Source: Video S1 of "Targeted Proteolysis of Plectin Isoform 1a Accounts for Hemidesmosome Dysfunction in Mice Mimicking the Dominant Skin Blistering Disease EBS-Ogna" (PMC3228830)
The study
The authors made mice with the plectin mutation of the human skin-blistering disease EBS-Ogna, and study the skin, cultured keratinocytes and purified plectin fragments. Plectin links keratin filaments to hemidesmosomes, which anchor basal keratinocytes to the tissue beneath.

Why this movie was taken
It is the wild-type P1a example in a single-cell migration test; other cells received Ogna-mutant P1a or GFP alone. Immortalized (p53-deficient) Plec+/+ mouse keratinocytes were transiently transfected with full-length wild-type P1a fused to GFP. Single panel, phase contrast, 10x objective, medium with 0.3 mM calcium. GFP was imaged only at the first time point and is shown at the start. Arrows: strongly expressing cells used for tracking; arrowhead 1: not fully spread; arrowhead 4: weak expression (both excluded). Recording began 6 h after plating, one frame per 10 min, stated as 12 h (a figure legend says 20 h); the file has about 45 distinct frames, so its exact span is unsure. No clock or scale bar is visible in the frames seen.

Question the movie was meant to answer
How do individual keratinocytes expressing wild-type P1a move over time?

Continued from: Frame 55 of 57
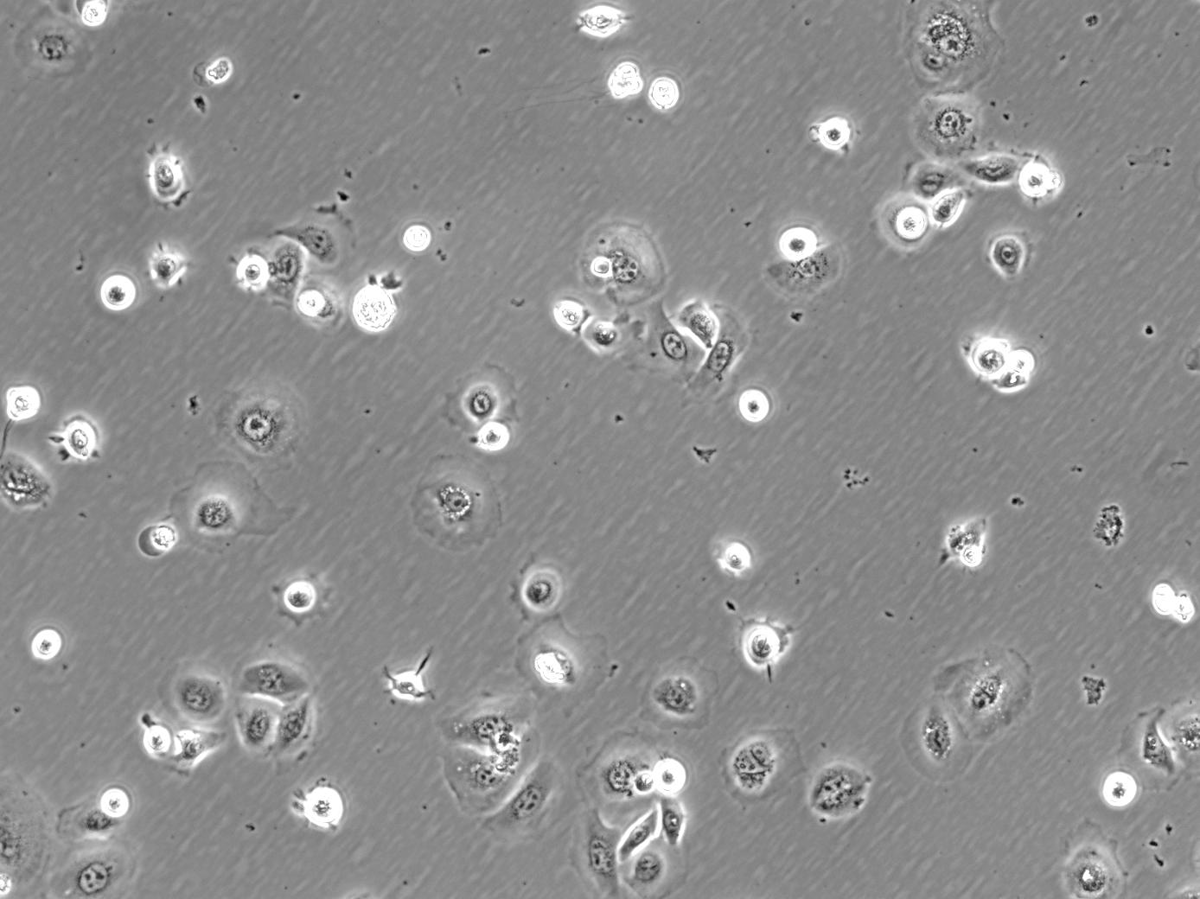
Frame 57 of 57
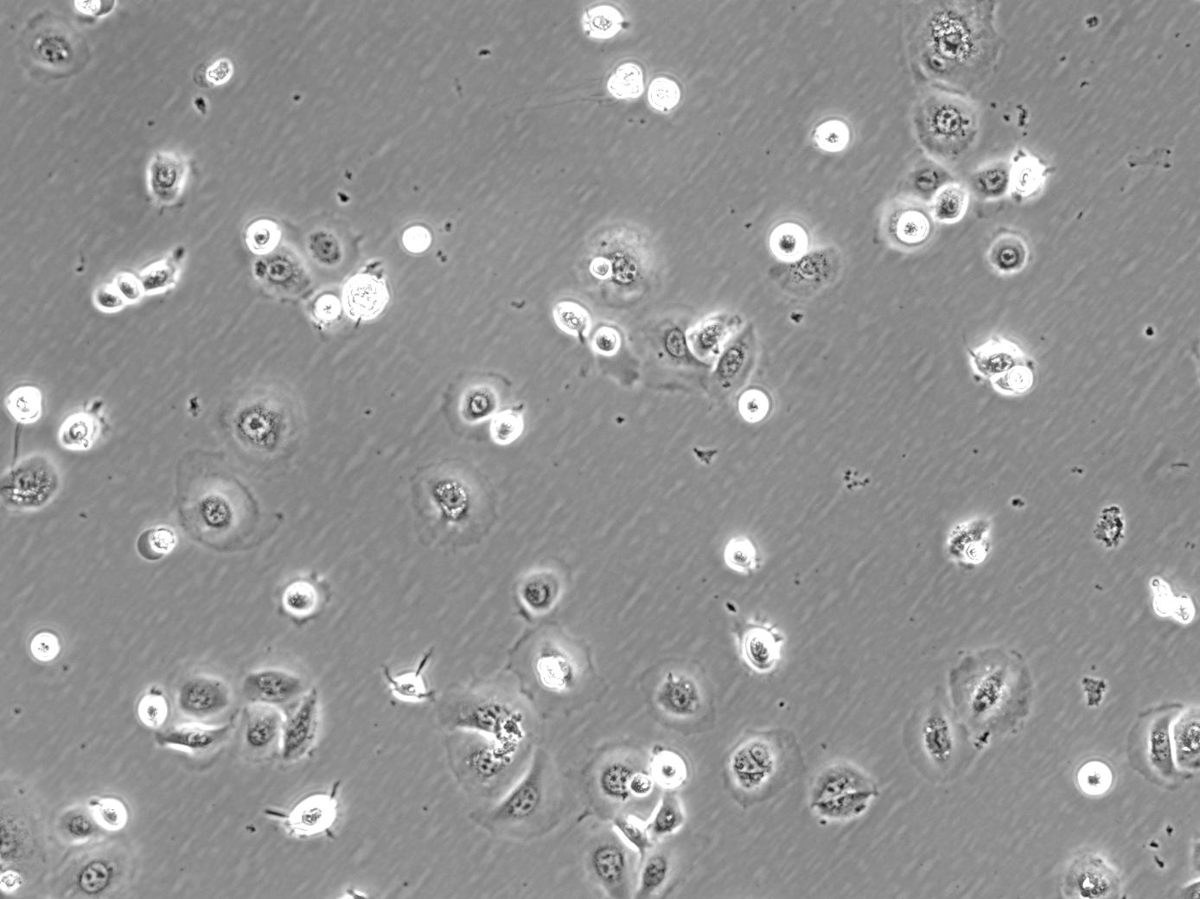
The rounded keratinocyte at the left was probably in mitosis rather than losing attachment. Its spiky partner elongates and makes contact within 10 min, and by 20 min the sphere has become two small touching cells in line with that partner, consistent with cytokinesis. The newly rounded neighbour of the lone arrowed cell remains single, so its fate is still open.

Weakly spread cells keep changing partners: the former chain's large sphere puts out new processes, mostly withdraws them and joins a small round member. The circling compact cell slides from below its flat host to the lower right, the host barely moving. The dying cell's host extends a lamella to one side, then becomes rounder, its nucleus nearly fixed; shifting traction probably cancels out.

Across the movie, lasting displacement came from a few sustained fronts, and most protrusion was exploratory. The three arrowed P1a-GFP cells end within about one nuclear width of where they began, whereas the clearest migrant, without detectable GFP, travels four to five. Several unlabelled flat cells stay equally still, so this movie fits firm anchorage by P1a but cannot show that the added P1a caused it.

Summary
These keratinocytes crawl when a lamella pulls on new adhesions while older contacts release; balanced or short-lived adhesion leaves them in place. Times count from frame 13, the first phase-contrast frame, at 10 min per frame (about 7.3 h to frame 57) and would lengthen if the stated 12 or 20 h is right. At the start, flat radial cells, including the three arrowed P1a-GFP cells, lie among many compact, poorly attached ones. Compact cells probe, slide and change partners throughout. The arrowed cells stay spread and nearly still, even when compact cells settle on or beside them. The unlabelled cell beside the concave cell steps away within 10 min, repolarizes sideways at 0.5–1 h, advances at about 3.3–4 h and again at about 5–7 h. Division repeatedly dismantles and rebuilds adhesion: spread cells round up, cleave and re-spread (about 1–2, 2.7–3.2 and 4.5–5 h). Daughters and arriving neighbours build small islands, while the former chain keeps breaking and regrouping. Hemidesmosome-like contacts are not visible, so their part is inferred.

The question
Largely, for these cells. The three arrowed P1a-GFP cells barely migrate: net nuclear displacement is about 0.4, 0.6 and 0.9 nuclear widths. The largest shift belongs to the lone arrowed cell and points away from a compact cell that settled against it, so it may be a push rather than a crawl. The clearest migrant, beside the concave cell, travels four to five nuclear widths and had no detectable GFP. However, other unlabelled flat cells stay equally still, so stillness is not peculiar to added P1a. In the paper's Ogna movie the two arrowed cells end roughly five times farther from their starts on average, which fits weaker anchorage by the mutant, and plectin-null keratinocytes are reported to migrate faster than wild-type ones [PMC8391331]. Three cells against two, in a denser field and without the GFP-alone control, cannot prove the effect.

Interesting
First, compact cells settle over the centres of flat hosts. One stays with the arrowed host (frames 13–57); at the start the host's P1a-GFP stops sharply around it, so it begins in an indentation rather than on a continuous lamella. Another moves from beside its host to over its centre (frames 29–57). This could be entosis, which loss of matrix adhesion or mitotic rounding can trigger in epithelial cells [PMC5505699], or simple overlap. Internalization is uncertain; confocal imaging with membrane labels and ROCK inhibition would test it.

Second, the large cell at the lower left edge rounds at frame 25, bubbles at frames 31–32 and is flat again by frame 40 without a seen cleavage. Mitotic slippage or failed cytokinesis, tolerated without p53, could produce such large cells or ones with two nuclei. My confidence is low to moderate, as it is partly out of view; histone-reporter imaging and DNA-content measurement would test it.

Third, the concave cell, P1a-GFP-positive but excluded as not fully spread, holds long processes almost unchanged (frames 29–57) while its body stays put. Excess P1a strengthening its anchorage is one guess; a stressed or dying cell is another. Labelling integrin β4, keratin and viability, then matching GFP level, would separate them.

